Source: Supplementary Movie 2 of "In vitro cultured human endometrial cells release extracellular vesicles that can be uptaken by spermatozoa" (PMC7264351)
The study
The authors collect extracellular vesicles (small membrane vesicles released by cells) from primary human endometrial cells, and test whether and how they interact with sperm from men with normal semen values.

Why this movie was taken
It belongs to a co-culture test modelling sperm meeting endometrial cells. Endometrial cells were labelled for 2 h with Vybrant DiO (green, a lipophilic membrane dye), washed to remove free dye and cultured for 48 h. Unlabelled sperm were then added for a further 48 h of co-culture. Only the endometrial cells were given dye directly. Single panel, live fluorescence microscopy, green channel. Frame interval, total duration and scale are not given. The paper does not identify the dark round areas or the individual bright objects in the frames.

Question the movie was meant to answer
After co-culture, where is green dye signal seen, and do the objects carrying it move or stay still?

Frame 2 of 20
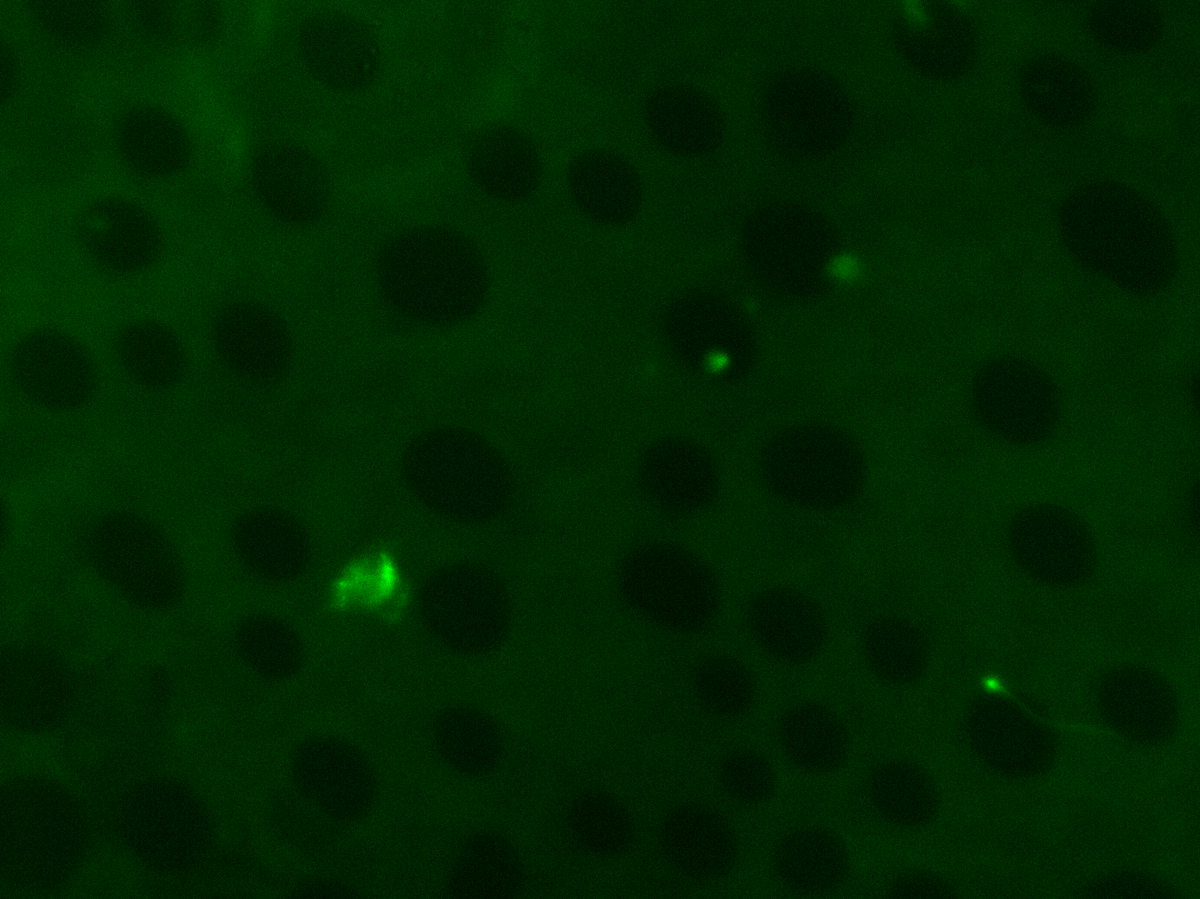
Endometrial cells line the uterus and release extracellular vesicles, membrane-bound packets that can carry lipids, proteins and RNA to other cells, including sperm passing through. Here the endometrial cells alone were loaded with DiO, which lodges in lipid membranes, so dye on a sperm must have come from them, whether by vesicles, direct membrane contact or leaked dye. The co-culture asks whether that transfer happens and whether the labelled carriers still move.

A diffuse glow surrounds many smooth, dark ovals. One reading is a confluent endometrial sheet that keeps dim dye in its cytoplasm, with the ovals as nuclei, but no cell borders show and the paper does not identify the ovals. Faint broad arcs of signal also cross one corner of the field, so part of the glow may come from dye in the fluid, far out of focus.

Against this background, one object has a compact bright head and a long, thin, fainter tail, the shape of a sperm. Its signal is strongest at the head end and continues weakly along the flagellum, which suggests it acquired dye, though autofluorescence cannot be excluded. Two smaller rounded spots could be sperm seen out of focus or dye-rich membrane material. The large, irregular bright mass is probably a dye-laden dying cell, debris or an aggregate. Individual vesicles are generally too small to resolve this way, and one frame cannot show what is swimming.

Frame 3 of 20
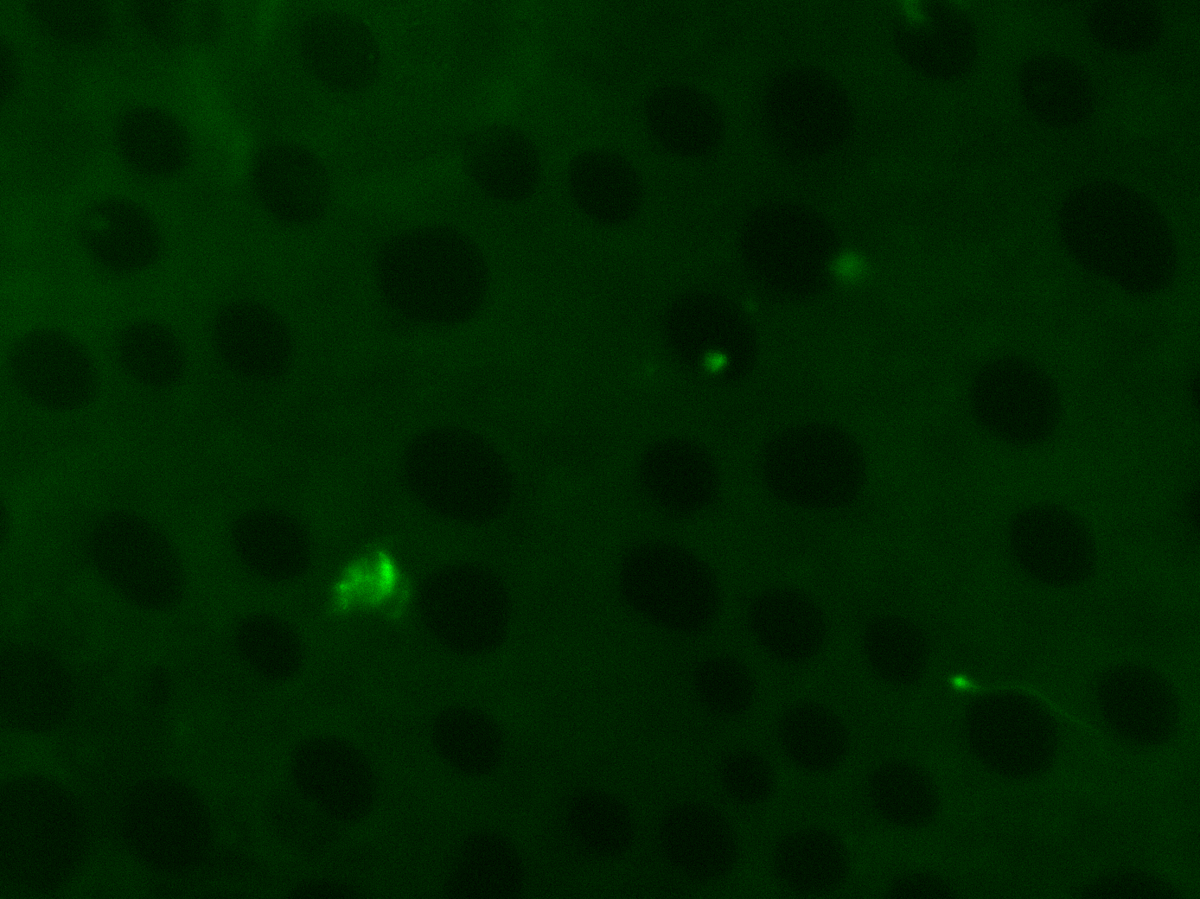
The dye-carrying sperm is alive and swimming. Its head advances by roughly a fifth of the visible tail length, and the trailing flagellum changes from a line crossing the neighbouring dark oval to an arch along its edge. The surrounding ovals and the irregular bright mass hold position, so stage drift or bulk flow cannot explain this. Such bending is normally powered by ATP-driven dynein motors sliding the axoneme's microtubules. Carrying the dye has therefore not abolished motility, although without the frame interval its speed is unknown.

The two rounded spots barely shift, so they show no clear swimming; attached or immotile sperm and membrane debris remain possible.

The sperm also weakens my earlier nuclear reading: if its visible tail is close to a typical human flagellum of about 50 µm, many ovals would measure 20–30 µm, large for nuclei. They could instead be whole cells or other structures excluding a diffuse glow.

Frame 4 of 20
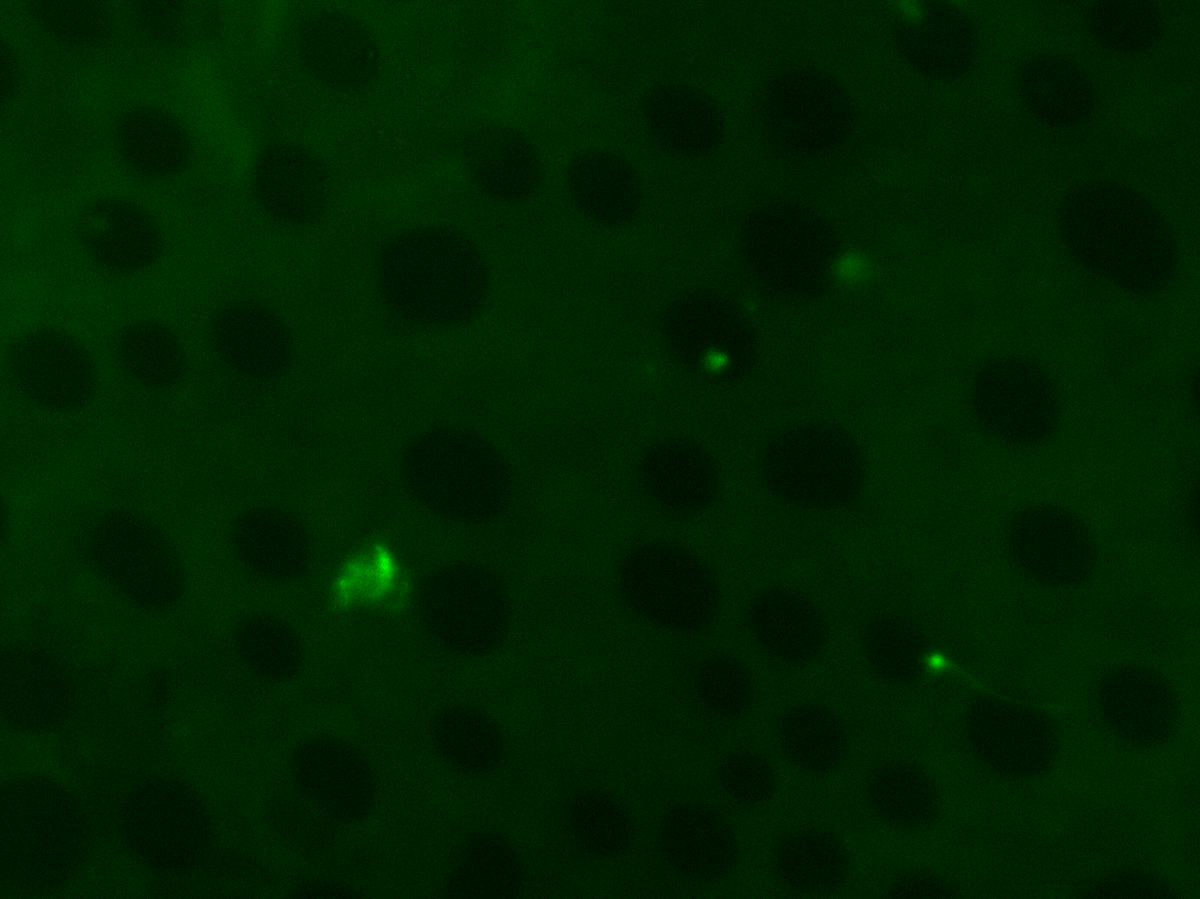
The sperm keeps swimming head-first. Its head advances by about another fifth of the visible tail length, similar to the previous step but swung roughly 40° to one side of it, and reaches the edge of the next dark oval. Meanwhile the flagellum swaps its arch for a shallow curve bowed the opposite way. That reversal fits alternating dynein activity on opposite sides of the axoneme, which bends the tail first one way and then the other; the matching swing of the head is yaw, the head recoiling against the tail. Human sperm beat at about 20 Hz in other recordings (PMC5680276), so whole beats may have passed unseen and the beat rate cannot be read from these frames.

The head signal also changes from elongated to rounder. A flattened head rolling as the sperm swims could do this, but so could a slight change in focus. The dye signal travels with the cell, still strongest at the head end and faint along the tail, so it appears to be held on or in the sperm. The two rounded spots barely move. The irregular mass shifts as a whole by about a fifth of the sperm's step while the ovals stay fixed, so it is probably held loosely, and nudged by flow or by something unseen.

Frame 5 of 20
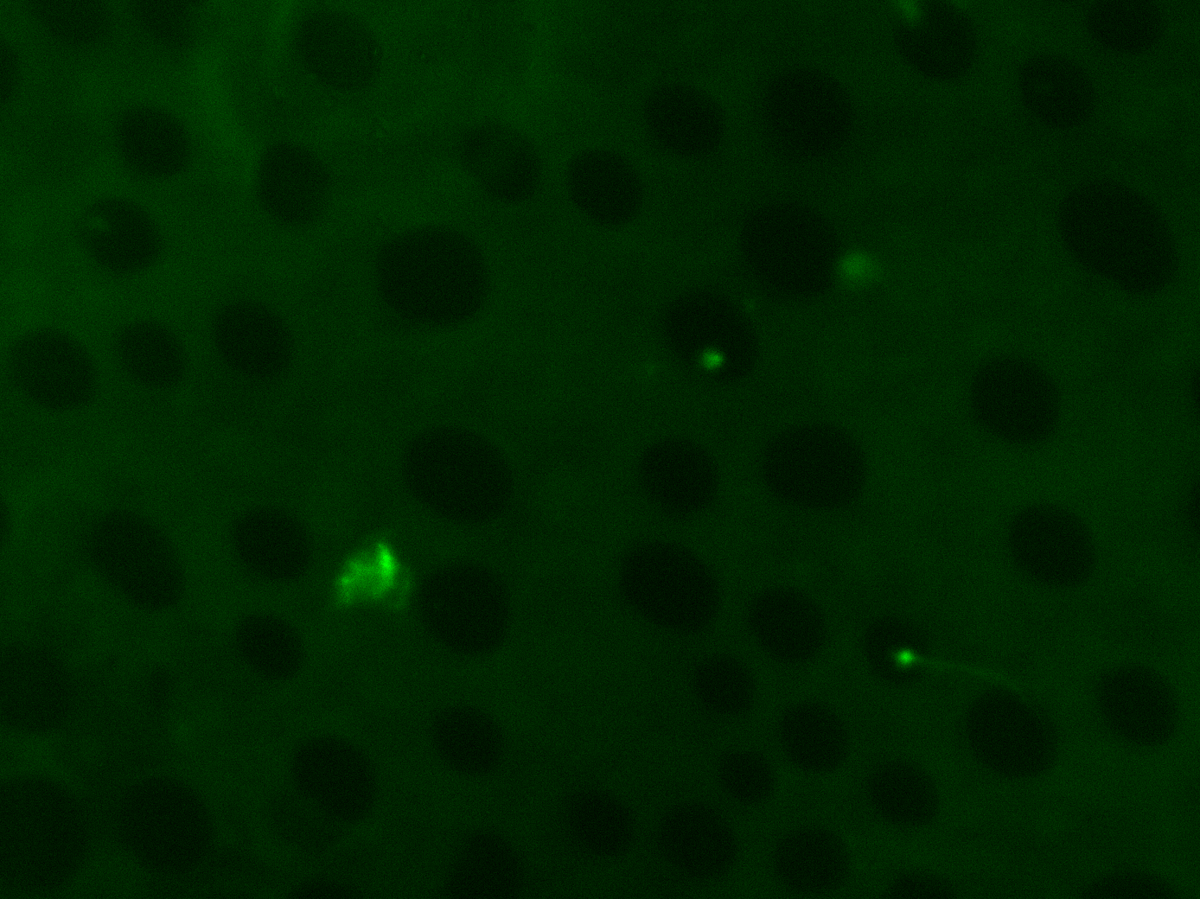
The sperm keeps swimming forward, its head again travelling about a fifth of the visible tail length, and it now lies over the oval whose edge it had just reached. Its heading swings back by about 30°, undoing most of the previous step's sideways swing, so this is better read as the return half of the yaw than as a deflection by the oval. Its head stays sharp, so the oval does not block its path; the two probably occupy different depths, with the sperm swimming in fluid beside the cell layer. This does not settle what the ovals are.

The flagellum's shallow bow has reversed again, its far end now curving toward the oval the sperm has left behind. Tail bow and head swing have now reversed together twice, as expected if alternating bends push the cell forward and rock its head from side to side.

The two rounded spots shift slightly in opposite directions, which stage drift cannot produce. They may be jiggling fragments or tethered sperm, but the shifts are small and no tail is visible, so directed swimming is not shown. The irregular mass barely moves this time.

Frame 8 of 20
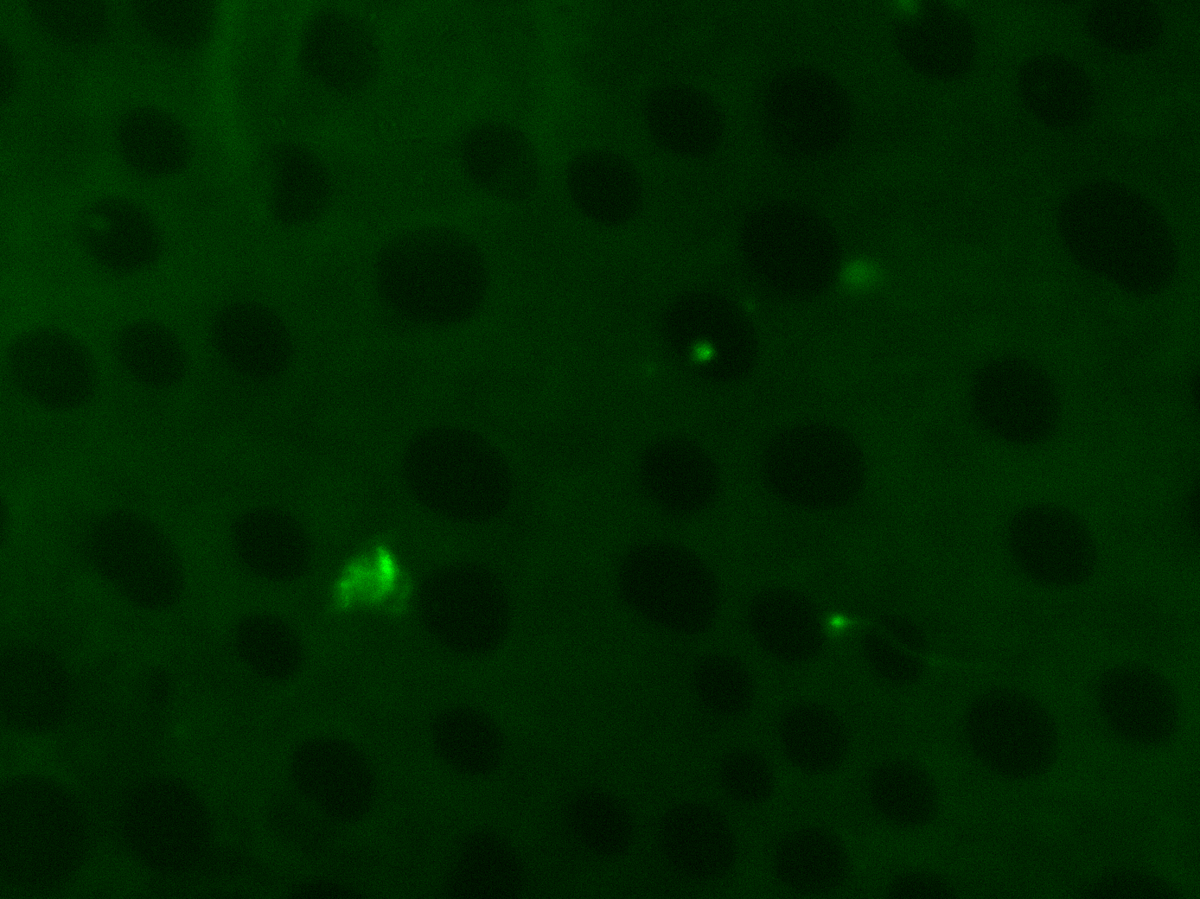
The sperm is still swimming steadily, advancing by about half its visible tail length in three near-equal steps. Its head has left the oval it was crossing and reached the edge of the next. On the way the flagellum bows one way (frame 6) and then the other (frame 7), and the head swings with it, well to one side in the first step and back in the second. This continues the side-to-side yaw expected as a beating flagellum pushes sideways as well as backward.

By frame 8 the flagellum holds two opposite bends at once, a shallow S across the oval behind the head. This fits bends travelling along the axoneme better than a tail swinging as one stiff rod, although the wave itself is not followed here. Propulsion and dye signal still coexist, with the head brightest.

Both rounded spots creep on in opposite directions, the smaller covering about one-seventh of the sperm's distance. Repeated displacement weakens pure jiggling; slow drift of loose membrane material, or weakly moving or tethered sperm, remains possible, since no tail is visible. The irregular mass moves only slightly. The faint broad arcs slide slowly across fixed ovals, so they belong to something drifting far out of focus rather than to the cell layer.

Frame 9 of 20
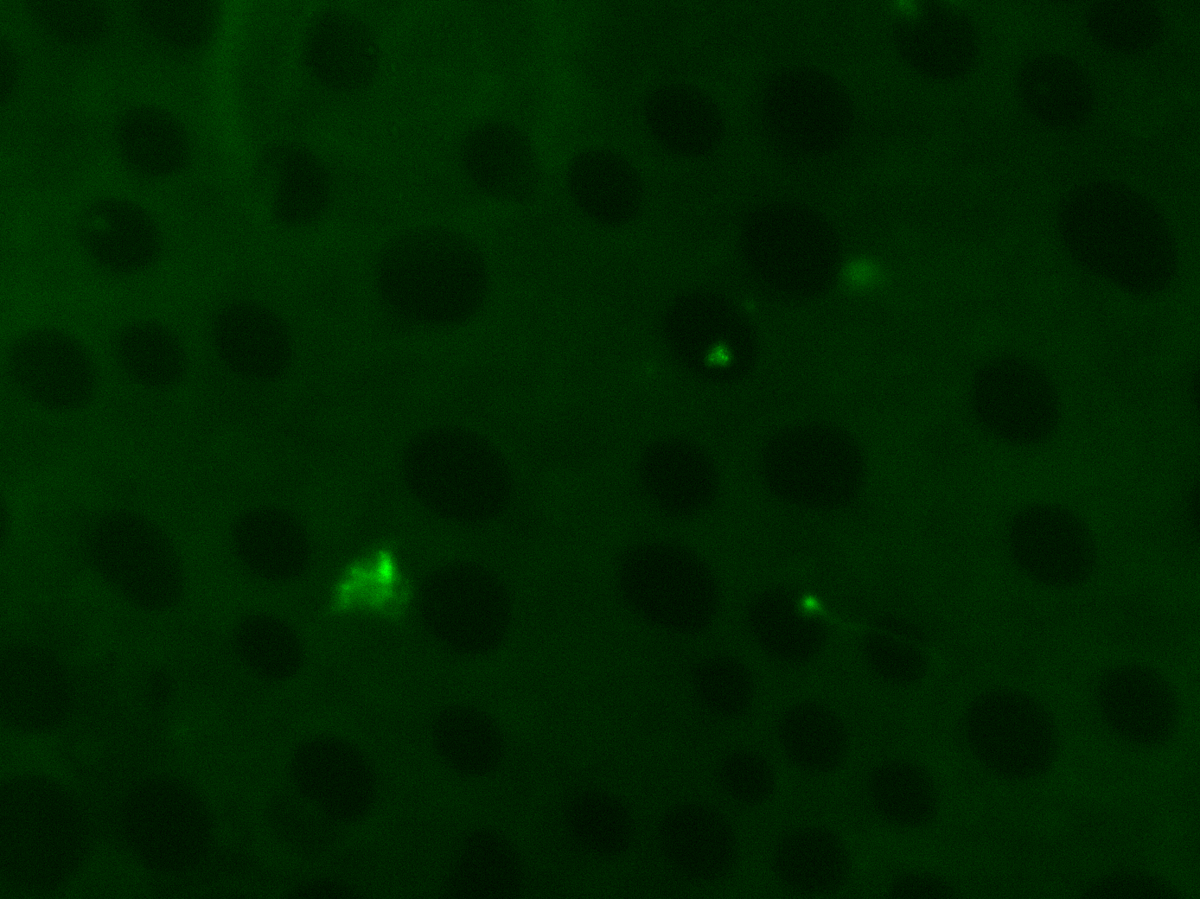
The sperm is still propelling itself, its head crossing the edge of the next oval and advancing by about a fifth of the visible tail length, much like earlier steps. This step swings more to one side than the line the near tail held before, again fitting the yaw of a beating flagellum. The S-bend has opened into a gentle, nearly straight curve, as expected if bends travel along the axoneme and leave the tail, though beats between frames are unseen.

The compact spot over the upper oval abruptly reverses its earlier creep, moving about half as far as the sperm, and changes from a smooth, rounded blur to a lobed, granular triangle, while the ovals and the other rounded spot hold still. A small aggregate of dye-rich membrane, knocked or carried loose and tumbling into sharper focus, is now the likelier explanation; a sperm nudging it or a sperm with an out-of-focus tail remains possible. The large irregular mass stays in place, but the bright strip along one flank becomes shorter, so the mass is probably turning or folding.

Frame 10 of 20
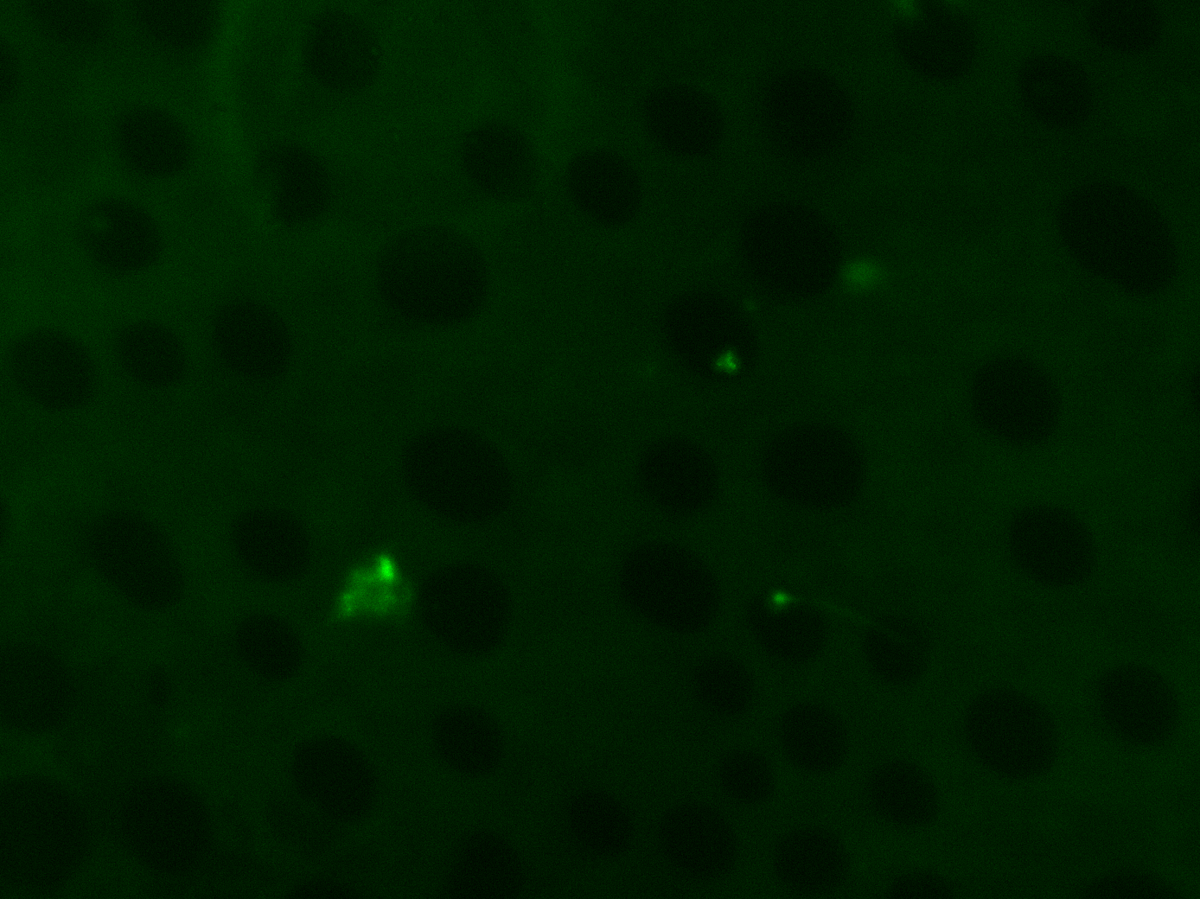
The sperm keeps propelling itself at a similar pace, its head advancing about another fifth of the visible tail length along the edge of the same oval. The flagellum now runs nearly in line with the head before curving away toward its tip, and the path swings back by about 25° from the previous step. This continues the yawing course of a beating cell, and dye is still visible on both head and tail. The whole field is about a fifth dimmer in this frame, so the general fading is not dye loss by the sperm.

The granular cluster over the upper oval moves about a third as far, roughly opposite to the sperm, while its lobes stay together. It has no visible tail, and the labelled sperm is too distant to be pushing it. A loose or tethered clump of dye-rich membrane, turning in local currents, remains likeliest, although an unlabelled sperm could be moving it unseen. The dimmer spot stays in place. The irregular mass also stays, but its bright flank strip has contracted further into a compact knob, which fits a floppy or dying cell, or an aggregate, folding or turning end-on. Carrying dye does not by itself mark an object as motile.

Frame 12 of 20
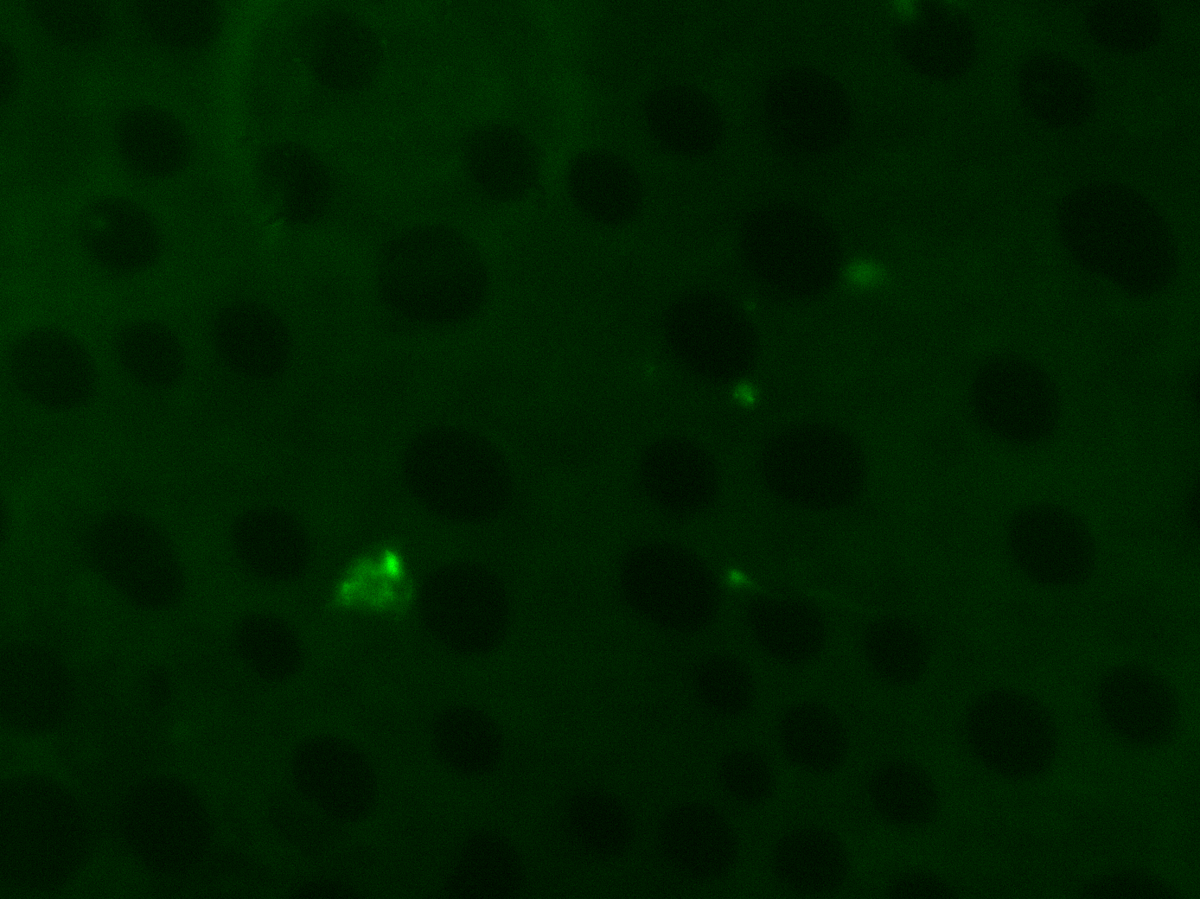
The sperm is still driving itself forward, its head advancing by roughly a third of the visible tail length over two similar steps, a little shorter than the earlier ones. It has left the last oval, crossed the gap and nearly reached the next. The flagellum stays broadly behind the head but bends one way just behind it and the opposite way farther back, a second S-shape that fits continued beating. The tail can still be followed to its tip, while the head has lost about a fifth of its brightness relative to the large mass. A rolling flattened head or a slight change of depth could do this more readily than loss of dye in so short an interval.

The granular cluster now slides off its oval, covering about three-quarters of the sperm's distance in one consistent direction while turning. That sustained travel makes the short tether I considered less likely. The faint out-of-focus arcs slide in nearly the same direction, about half as far, so a local current carrying a loose clump fits best; an unlabelled sperm pushing it remains possible, since no tail is visible. The dimmer spot holds still, while the large mass only turns or reshapes slightly in place.

